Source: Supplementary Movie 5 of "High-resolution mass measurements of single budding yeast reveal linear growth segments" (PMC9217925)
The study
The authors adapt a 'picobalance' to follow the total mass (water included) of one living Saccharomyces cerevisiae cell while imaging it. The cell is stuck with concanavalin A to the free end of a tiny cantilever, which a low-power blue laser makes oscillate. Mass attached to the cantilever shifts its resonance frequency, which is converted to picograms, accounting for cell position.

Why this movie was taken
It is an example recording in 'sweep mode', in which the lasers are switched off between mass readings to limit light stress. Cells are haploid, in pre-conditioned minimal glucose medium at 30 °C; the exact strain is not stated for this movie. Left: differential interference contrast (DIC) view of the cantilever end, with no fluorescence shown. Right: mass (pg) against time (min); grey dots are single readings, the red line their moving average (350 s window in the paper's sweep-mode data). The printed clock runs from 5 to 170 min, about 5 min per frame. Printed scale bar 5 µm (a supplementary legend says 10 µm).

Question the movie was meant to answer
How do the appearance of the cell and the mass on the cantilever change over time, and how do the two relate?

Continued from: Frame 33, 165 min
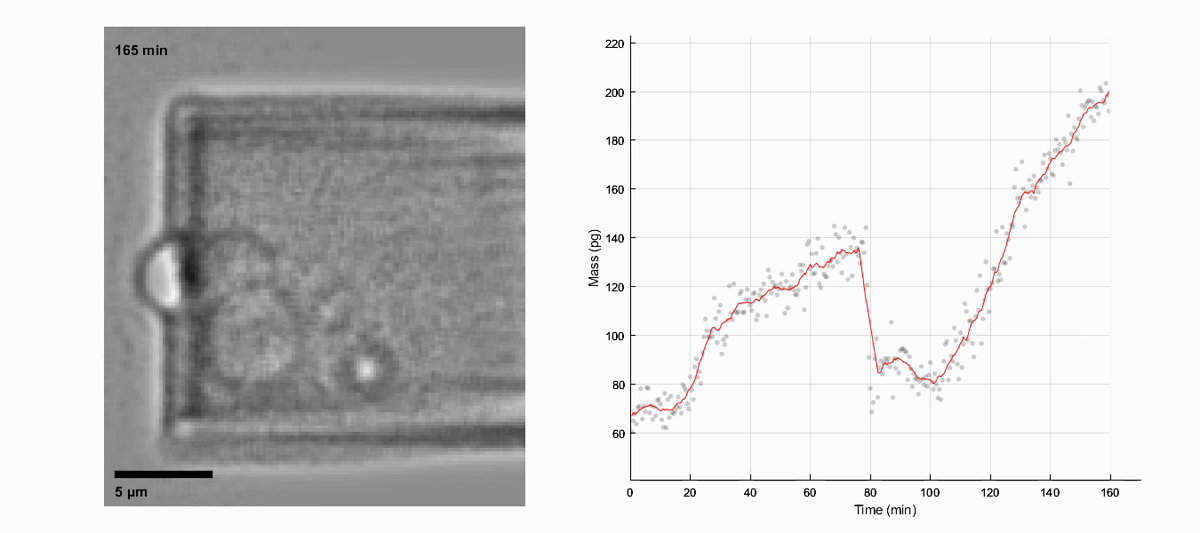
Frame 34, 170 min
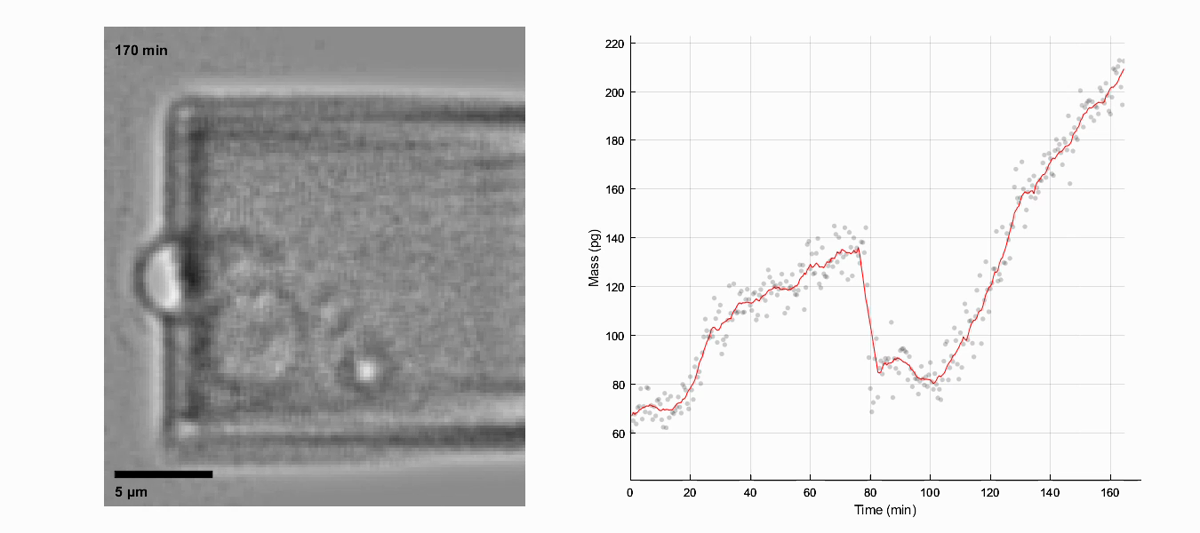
The cells are still growing as the recording ends, but this last gain cannot be assigned to one of them. The average mass rises from about 200 to 209 pg by 165 min on the graph, while the bud's rim beyond the free edge does not measurably advance and the mother stays near 5.3 µm. Shared among the bodies, 9 pg would widen each by less than 0.1 µm, too little to see. The second cell's far wall fades again, as it did at 155 min, probably through focus.

Since 140 min the gain has held near 1.6 pg/min. Constant and exponential growth would differ by only about 1 pg midway through this stretch, so the trace cannot separate them. A 5.3 µm mother, a daughter of about 5 µm and a 4.3 µm bud would weigh about 205 pg, so the final reading fits what is in view. Broadly, mass rises as the mother widens and two successive buds appear and enlarge; the fall and rebound outpace growth and go with the first daughter's shift of position. No division is resolved.

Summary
A budding yeast cell takes up water and nutrients and builds protein, membrane and wall. After Start, polarised secretion is known to send most new surface into a bud, and an attached daughter is still weighed with its mother.

Here one rounded cell began near 70 pg, with no bud resolved. A probable bud showed at the cantilever's edge by 20 min (clock), within a frame of the mass turning upward at about 15 min on the graph, where times run 5 min behind the clock throughout. Mass rose steeply to 103 pg by 28 min (graph), then more slowly to 135 pg by 75 min, while the mother widened from about 4.9 to 5.4 µm and the bud reached about 3.8 µm. At about 79 min (graph) the reading fell to about 85 pg, in the same frame in which the smaller body jumped nearly 1 µm outward (clock 85 min); by 100 min (clock) it lay beside the mother. From 102 min (graph) mass rebounded faster than biosynthesis should allow, then rose at about 1.6 pg/min from 140 min to 209 pg at 165 min. A second bud probably appeared near the mother–daughter junction at about 125 min (clock) and grew to about 4.3 µm. No division was resolved.

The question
The movie answers it in good part. Mass rises as the mother widens and buds appear and enlarge: the 30, 55 and 80 min frames show this for the first bud, and those from 130 to 165 min for the second. Treating the visible bodies as spheres gives about 120–125 pg just before the fall (reading 135) and about 205 pg at the end (reading 209), a rough match, since daughter size is partly hidden. The overall gain, about threefold, is plausible for yeast.

Two stretches do not follow visible size. The first jump coincides with bud emergence but is larger than mother and bud account for. The fall and rebound (85 to 130 min) outpace growth: the low reading is close to the mother alone while the daughter is still in view, and by 150 min (graph) the trace is back near the line extended from before the fall. Temporary loss of the daughter's mechanical coupling is my favoured explanation, but it is inferred. Elsewhere in this study the authors mark the (partial) detachment of a daughter on another cell's mass trace. Necks, septa and nuclei are unresolved, so growth rates cannot be matched to cycle stages.

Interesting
First, the balance seems to weigh only what is firmly attached. The fall comes with the daughter's shift, and its size, about 50 pg, is close to that of a daughter spanning about 4 µm. Septum digestion after cytokinesis (PMC4951512) may have freed it to pivot, about 65 min after bud emergence. Confidence is moderate for lost coupling and low for septum digestion as the cause. A septin or septum marker with side-view imaging could test this, as could repeating it in a separation-defective mutant.

Second, the change of pace from flat to steep coincides with bud emergence, as in another cell of this study, which stays flat until its budded phase begins. It could be faster growth or water uptake around Start, or partly altered loading as the bud forms. Confidence is moderate for the coincidence and low for the cause. Whi5 and septin reporters, with volume measured alongside mass, would distinguish these.

Third, the second bud appears about 100 min after the first, near the mother–daughter junction, and this interval is close to the overall mass-doubling time. Haploids commonly bud in the axial pattern, beside the previous division site (PMC10617600, PMC3050797), so either the mother or the daughter could be its parent. Confidence in a new bud is moderate; in its parent, low. Bud-scar staining and a bud-neck marker would identify the parent; a *bud3* mutant would test axial site choice.

